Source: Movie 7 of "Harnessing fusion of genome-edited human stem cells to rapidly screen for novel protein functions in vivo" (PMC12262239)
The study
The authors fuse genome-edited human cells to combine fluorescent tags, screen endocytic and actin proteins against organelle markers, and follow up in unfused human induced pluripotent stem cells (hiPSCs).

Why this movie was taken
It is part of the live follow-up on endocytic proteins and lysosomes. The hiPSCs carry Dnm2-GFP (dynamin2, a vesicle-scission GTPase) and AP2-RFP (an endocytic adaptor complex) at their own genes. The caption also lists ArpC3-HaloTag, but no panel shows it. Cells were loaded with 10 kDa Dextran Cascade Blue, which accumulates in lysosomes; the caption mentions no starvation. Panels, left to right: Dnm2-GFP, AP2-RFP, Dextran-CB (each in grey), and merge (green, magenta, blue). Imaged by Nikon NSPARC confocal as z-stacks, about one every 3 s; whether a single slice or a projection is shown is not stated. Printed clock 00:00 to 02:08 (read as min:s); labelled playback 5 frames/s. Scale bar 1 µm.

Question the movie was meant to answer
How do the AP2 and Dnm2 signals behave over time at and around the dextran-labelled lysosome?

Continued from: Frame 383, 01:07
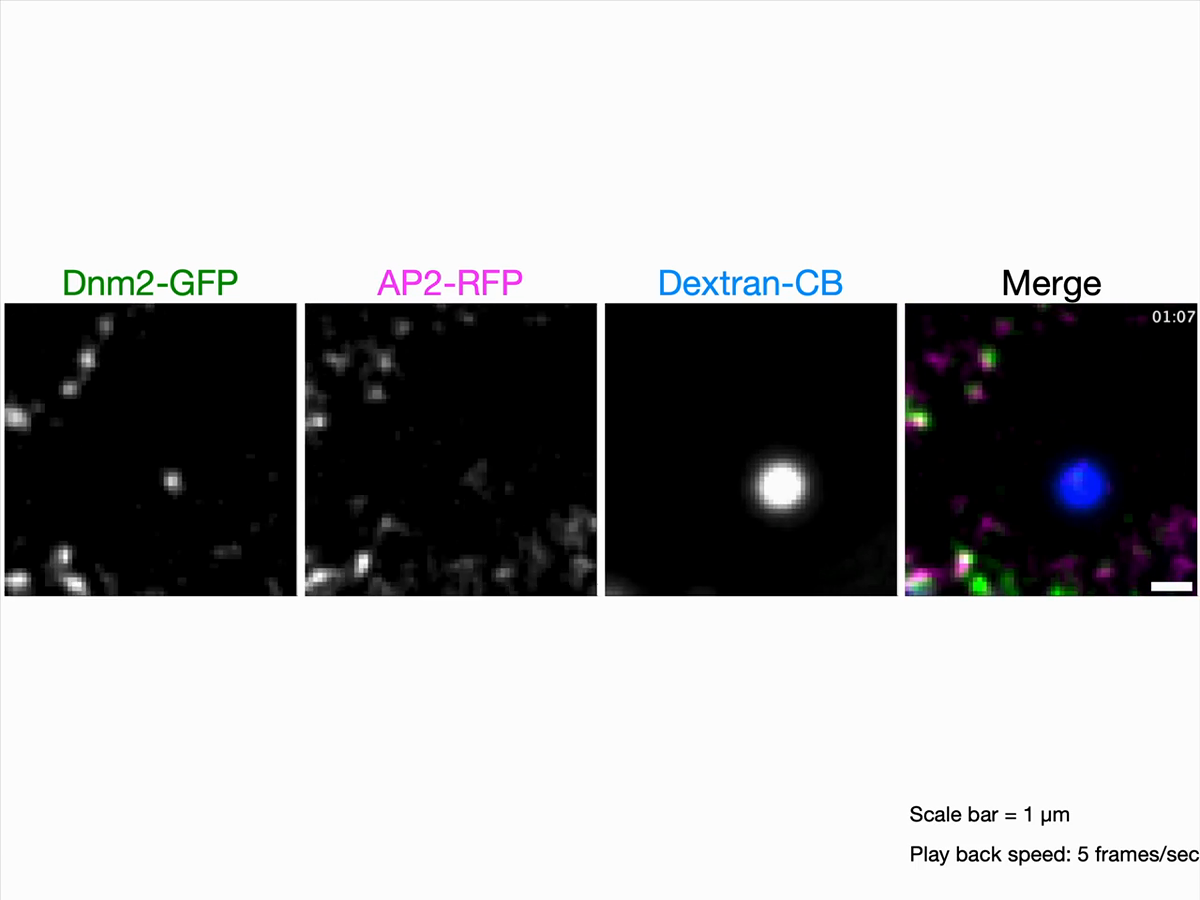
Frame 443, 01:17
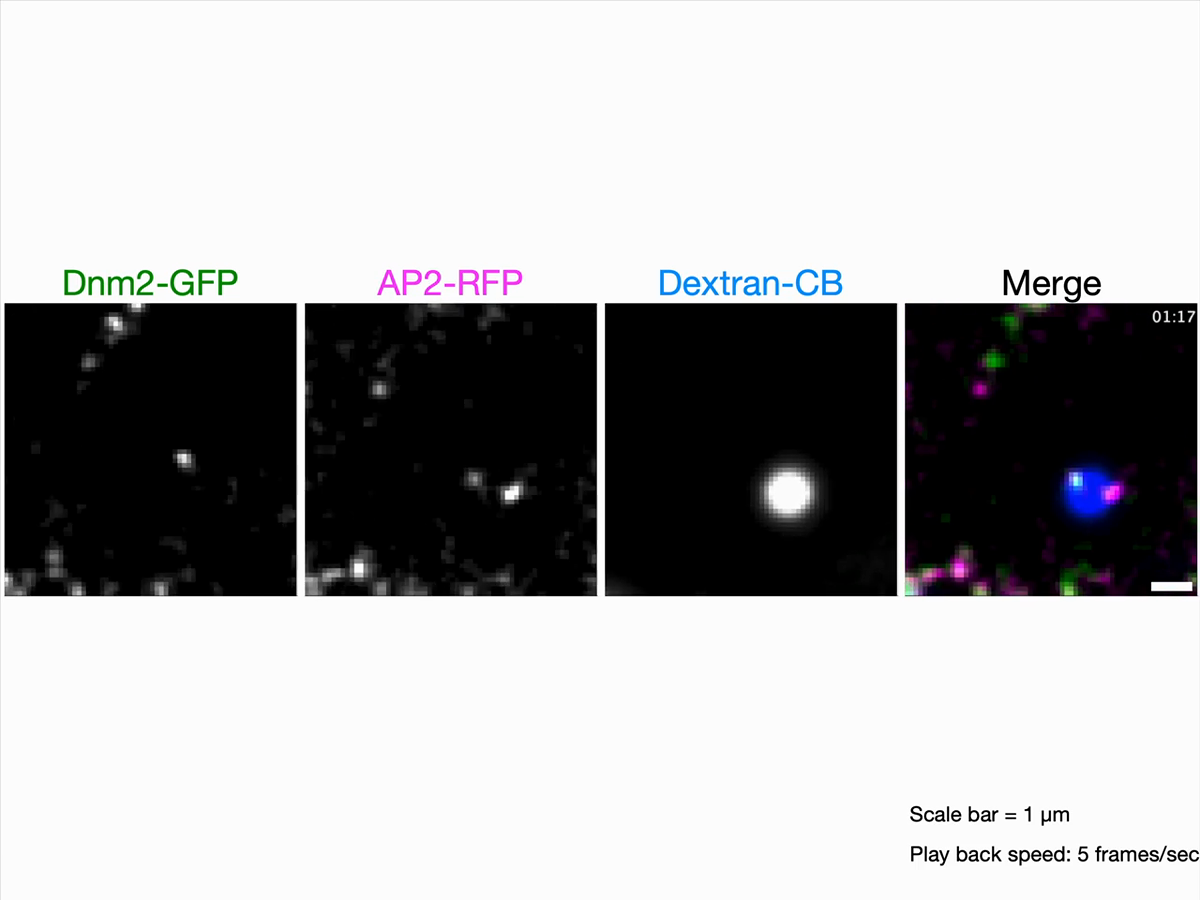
The lysosome now carries a persistent Dnm2 site at its surface, joined repeatedly by AP2, which revises my 00:41 view that a pause brings no lasting association. The faint signals of 01:07 become a compact punctum strong in both proteins at 01:08, and Dnm2 is there in every image to 01:17; while the organelle drifts only about 0.3 µm, the punctum shifts toward its rim. About 10 s together suggests a coated site on the lysosome or a carrier docked to it, rather than a passing overlap. AP2 fluctuates, clear at 01:08, 01:10, 01:14 and 01:17 but weaker relative to Dnm2 in between. Both proteins appear together within an image or two, so no firm recruitment order emerges.

By 01:17 a strong AP2 punctum with only weak Dnm2 lies on the opposite rim. Weaker AP2 was about 1.2 µm away at 01:13 and 01:14, and at 01:16 a spot stood just outside the rim, so arrival or entry into focus is likelier than gradual coat growth. The lysosome stays bright and round, giving no sign of tubulation or scission.

Separately, a Dnm2-rich, AP2-poor punctum comes within about 2.3 µm at 01:14, draws back by 01:15 and is gone by 01:17, like a mobile carrier.

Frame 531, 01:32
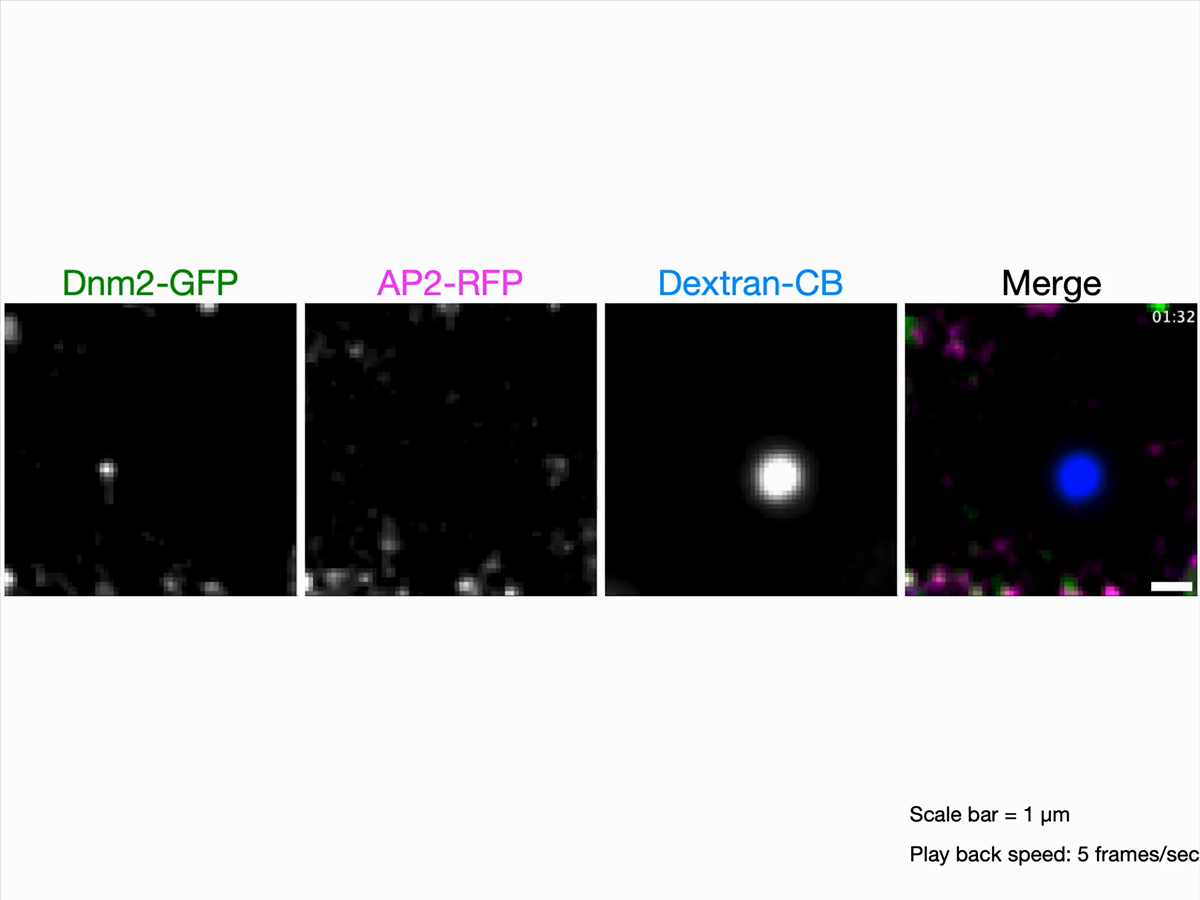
The Dnm2/AP2 site at the lysosome's surface becomes mobile and then leaves or disappears. At 01:18 one punctum strong in both proteins overlaps the lysosome; it is just outside the rim at 01:19, elsewhere on the rim at 01:20, and over the organelle at 01:21 with bright Dnm2 but little AP2. By 01:22 neither is detectable there. From 01:08, the association lasted about 14 s, and AP2 fell before Dnm2 went.

In the very next image an equally bright Dnm2-rich, AP2-poor punctum appears about 3.4 µm from the lysosome's centre, then moves about 1 µm farther away by 01:24. A carrier leaving the lysosome could account for this, perhaps after scission. It would have to cover nearly 3 µm between images: about 1 µm/s if stacks are 3 s apart, but about 3 µm/s by the printed clock, faster than the roughly 1.2 µm/s of dynein in HeLa cells [PMC13016606]. The path between is not seen and no dextran leaves with it, so an unrelated carrier or local coat disassembly would also fit.

The AP2 punctum has left the opposite rim, but AP2 spots recur about 1 µm from the lysosome's centre until 01:26, just beyond contact. The lysosome keeps its round shape and bright dextran, drifts only a little, and is free of both proteins from 01:22 to 01:32.

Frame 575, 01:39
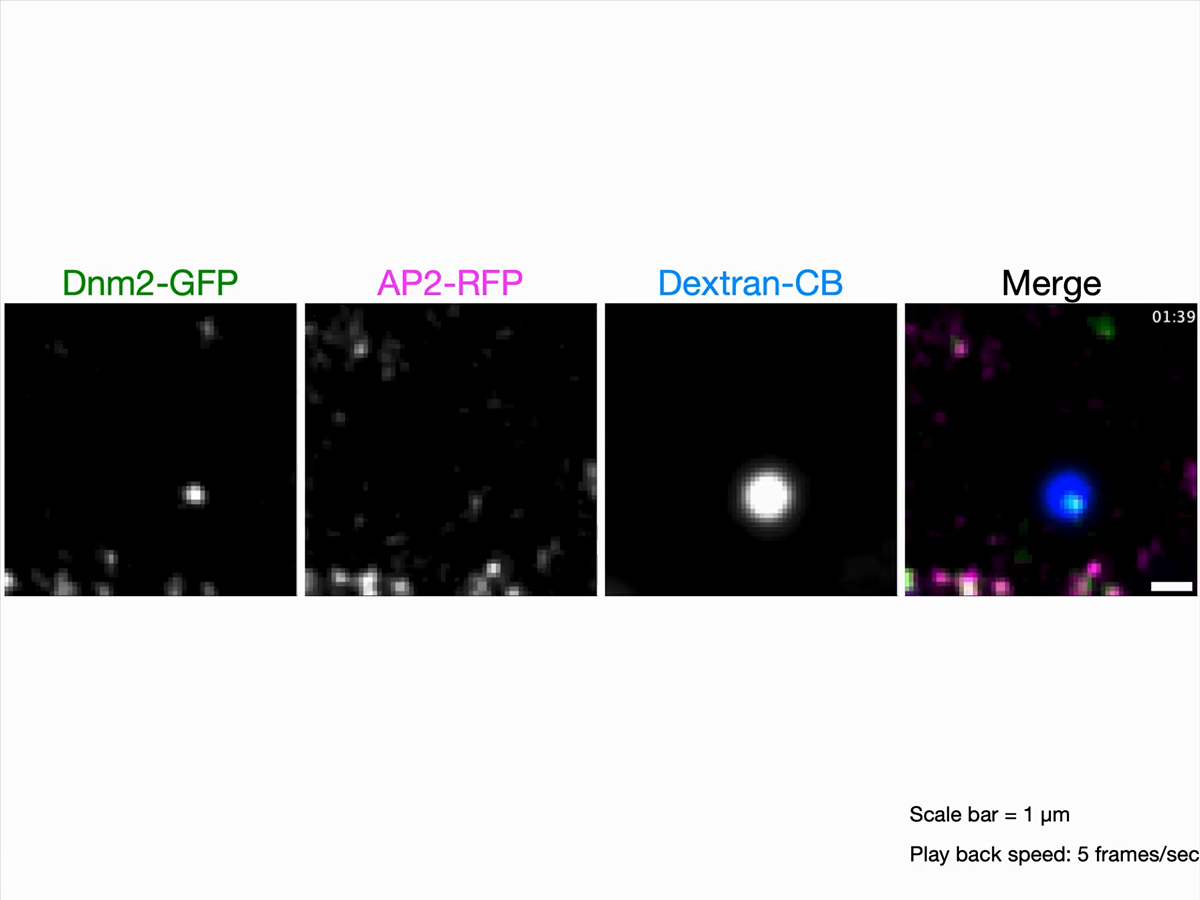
A mobile Dnm2-rich structure now travels to the lysosome and settles on its surface, so Dnm2 here arrives in a punctum rather than first building up on the rim. It appears about 1.8 µm from the lysosome's centre at 01:33, with weak AP2. Only a faint Dnm2 spot is left in that region at 01:34 and none at 01:35, so the approach itself is missed. At 01:36 an elongated Dnm2-rich structure is close to the rim, about 0.9 µm from the centre. It is on the rim at 01:37 and 01:38 and overlaps the lysosome about 0.2 µm from its projected centre at 01:39.

AP2 is weak throughout, rising a little at 01:38, so it does not come first. An endosomal or endocytic carrier docking would fit, as would one passing above or below; the gap means that the carrier of 01:33 and the one that docks may not be the same. This makes carrier docking likelier for the 01:08 to 01:21 association too. The lysosome drifts only about 0.3 µm and stays round and bright, without visible tubulation, scission or cargo transfer.

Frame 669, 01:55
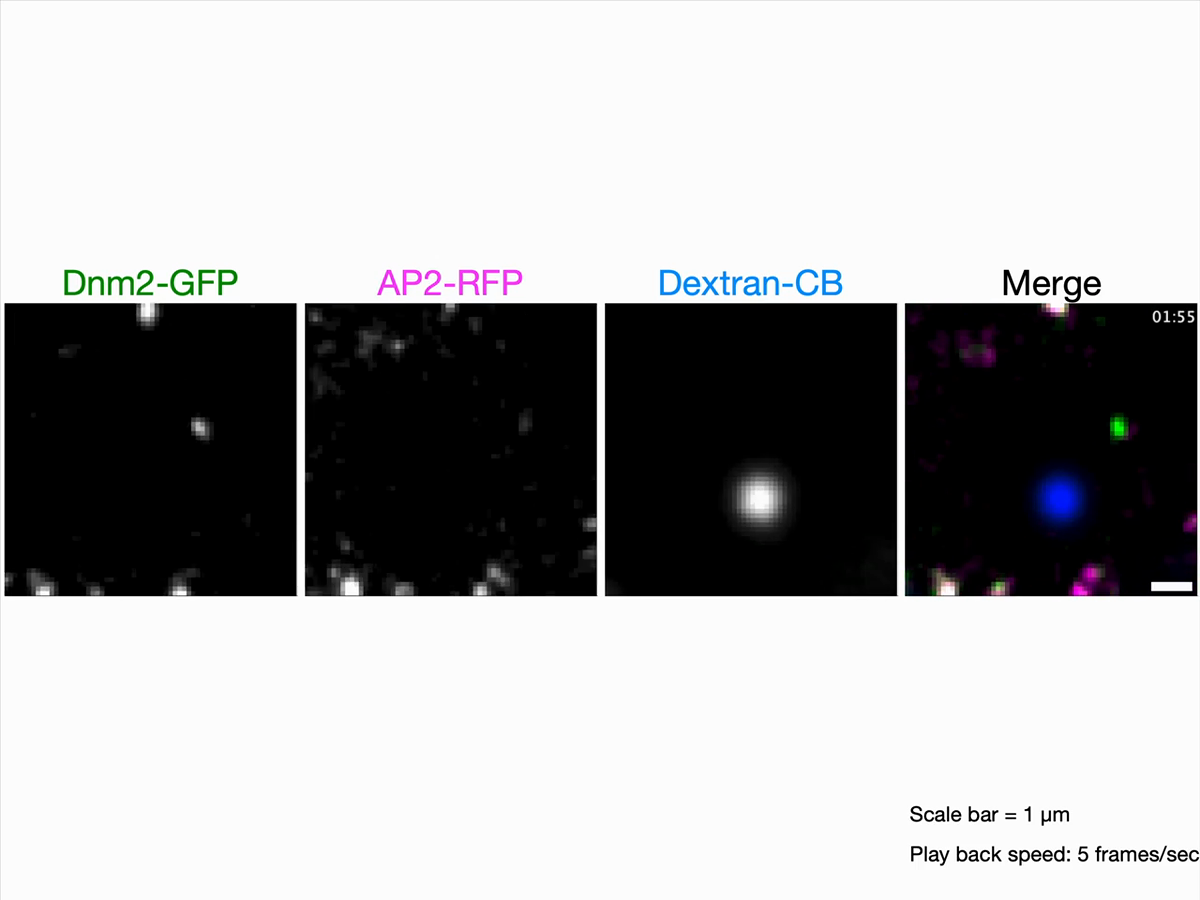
The Dnm2-rich structure behaves like a mobile carrier making repeated contacts with the lysosome before it leaves. At 01:40 it overlaps the lysosome and AP2 is briefly clear on it, but AP2 is weak again by 01:41, when the carrier is on the opposite rim. It steps just off at 01:42, is back near the rim at 01:43 and overlaps once more at 01:44. It then withdraws to about 1.1 µm from the centre at 01:45 and 1.9 µm by 01:49. It swings in to about 1.5 µm at 01:51, out to 2.6 µm at 01:54, and stands at 2.2 µm at 01:55. Such back-and-forth retreat fits opposing motors or a carrier moving on a loose tether. A second carrier could have made the later contacts.

Dnm2 reaches the lysosome before the 01:40 rise in AP2, the reverse of coated-pit order. Weak, variable AP2 accompanies it after 01:45, so the carrier probably retains some adaptor, though colour crosstalk could contribute. Neither protein is left on the lysosome, which argues for docking and release over a coat assembling there.

The dextran drops at 01:44 and has not recovered, unlike earlier dips. The departing punctum carries no visible dextran and the lysosome stays round, so a focus change is likelier than cargo transfer or scission.

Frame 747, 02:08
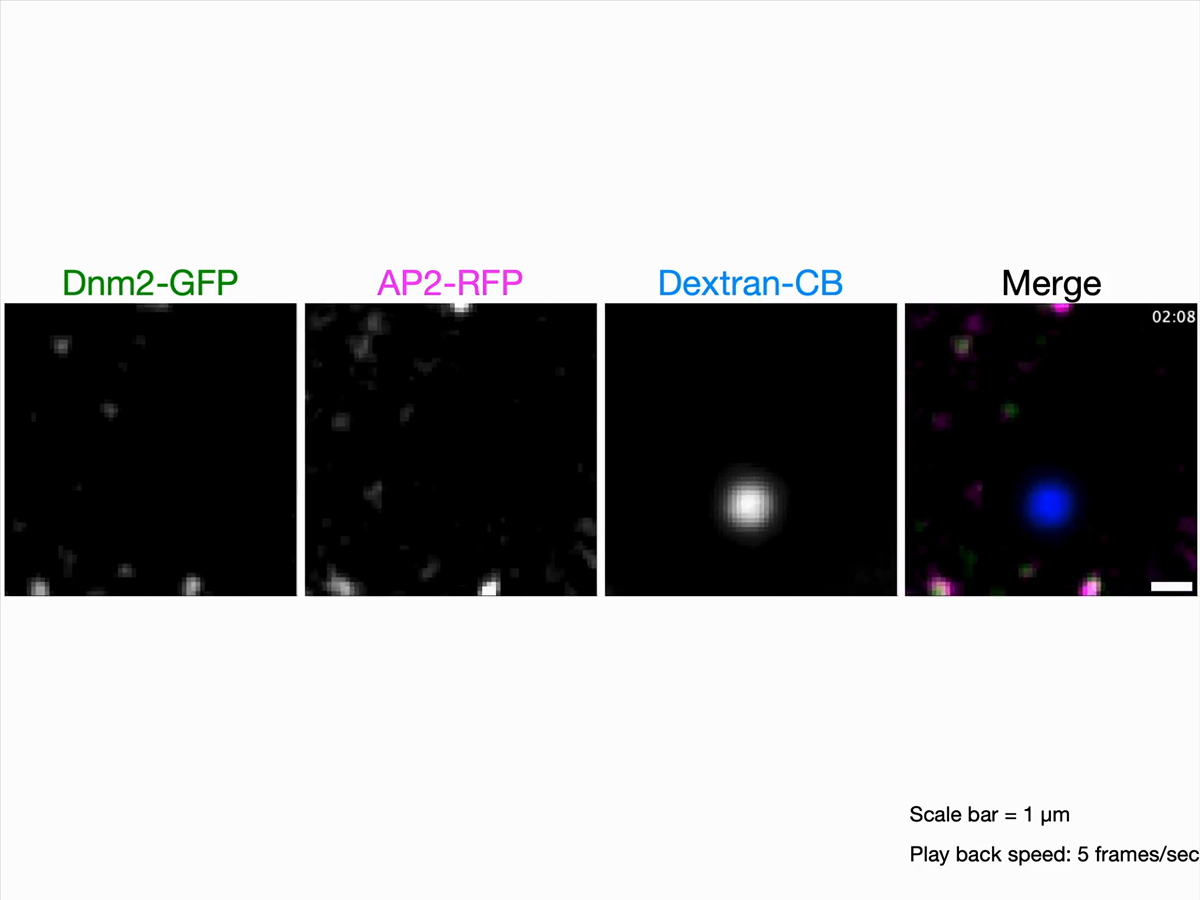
The Dnm2-rich carrier stays near the lysosome but does not redock. AP2 brightens on it at 01:56 to nearly match Dnm2, then falls, and from 01:57 to 02:01 it hovers about 1.8 to 2 µm from the lysosome's centre while its Dnm2 fades. AP2 that varies independently of Dnm2 is unlikely to be crosstalk alone. After 02:01 only weak Dnm2 spots remain about 2.3 to 2.9 µm away. They shift by more than 1 µm at 02:02 and 02:06, so the carrier may still be moving, but its identity is no longer secure.

The lysosome drifts only about 0.3 µm and stays round and uncoated. Its dextran recovers partly around 02:05 and dims again by 02:08, without returning to its level before 01:44. Changes in both directions favour focus over lasting cargo loss.

About 4.3 µm away, AP2 condenses into a compact punctum by 01:59. Dnm2 flickers there and is strongest at 02:05, when AP2 is also brightest; AP2 then falls to about a quarter by 02:08 while some Dnm2 remains. This resembles a late coated pit losing its adaptor, although flicker and earlier Dnm2 traces leave the order tentative. The lysosome shows only transient contacts, with no resolved scission.

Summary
AP2 gathers cargo into clathrin-coated pits, and dynamin2 helps cut the vesicles free; in other systems clathrin, probably with AP2, and dynamin also help rebuild lysosomes from autolysosomes [PMC10002637]. Here, one round, dextran-filled lysosome is followed beside a crowded zone of AP2/Dnm2 puncta. Until about 00:39 it is mobile: it hops, jitters at the field edge, runs at nearly 1 µm/s by the printed clock (00:26 to 00:29) and reverses (00:37), as expected of opposing microtubule motors, with only faint, passing AP2. From 00:41 it mostly rests, and contacts become clearer. A small AP2/Dnm2 punctum stays at its rim from 00:46 to 00:50. An AP2/Dnm2 site appears faintly at 01:07, is strong at 01:08, persists to 01:21 and is gone by 01:22, when a Dnm2-rich punctum appears 3.4 µm away. A Dnm2-rich carrier then reaches the rim by 01:36 or 01:37, contacts the lysosome repeatedly until 01:44 and withdraws. At 02:08 the lysosome is uncoated, round and still dextran-filled. No tubule, daughter or scission was resolved.

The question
The movie answers this partly. AP2 and Dnm2 do appear at the lysosome, but intermittently, in small puncta rather than as a lasting coat. AP2 alone is faint and brief early on (00:00, 00:28, 00:40) and again at 00:57 to 01:00. Both proteins sit together at 00:46 to 00:50 and, for about 14 s, at 01:08 to 01:21, where AP2 fluctuates and falls before Dnm2 goes. From 01:36 to 01:44 Dnm2 comes in a moving punctum and AP2 is clear only at 01:40, after Dnm2. So no consistent AP2-then-Dnm2 order emerges at the lysosome, and carrier docking is at least as likely as assembly on it. Away from the lysosome, by contrast, Dnm2 joins AP2 puncta already in place (00:15 and, less cleanly, 00:42), the order expected of coated pits. The clock advances one second per image although stacks are said to be about 3 s apart, so speeds and durations may need rescaling about threefold; the unstated projection leaves true membrane contact unresolved.

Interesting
First, the clearer AP2/Dnm2 contacts all came after the lysosome slowed (00:41 onward). Pausing could allow docking, or contacts could help hold the organelle. Confidence is low, from one lysosome; tracking many lysosomes and stopping them with nocodazole would test whether contact follows immobility.

Second, Dnm2-rich puncta with little or varying AP2 move over micrometres (01:01 to 01:16, 01:22 to 01:24, 01:33 to about 02:01), and one appears just as the 14 s site vanishes. They may be endosomes or carriers that keep dynamin after losing most of their AP2, and the last may have left the lysosome. I am fairly confident of the movement, less of their identity or origin; clathrin, Rab5 or sorting-nexin labels, with faster imaging, could identify them.

Third, the crowded zone thins: its many AP2/Dnm2 puncta and dextran-filled neighbours at 00:00 are few or absent by 02:08. AP2 there falls by more than 90%, but only by about half elsewhere in the field, so bleaching alone is unlikely. The neighbouring compartments are mostly gone by about 00:44, so that part of the cell moving out of focus or out of the field is likelier than falling endocytic activity. Full z-stacks, bleaching controls and transferrin uptake would separate these.

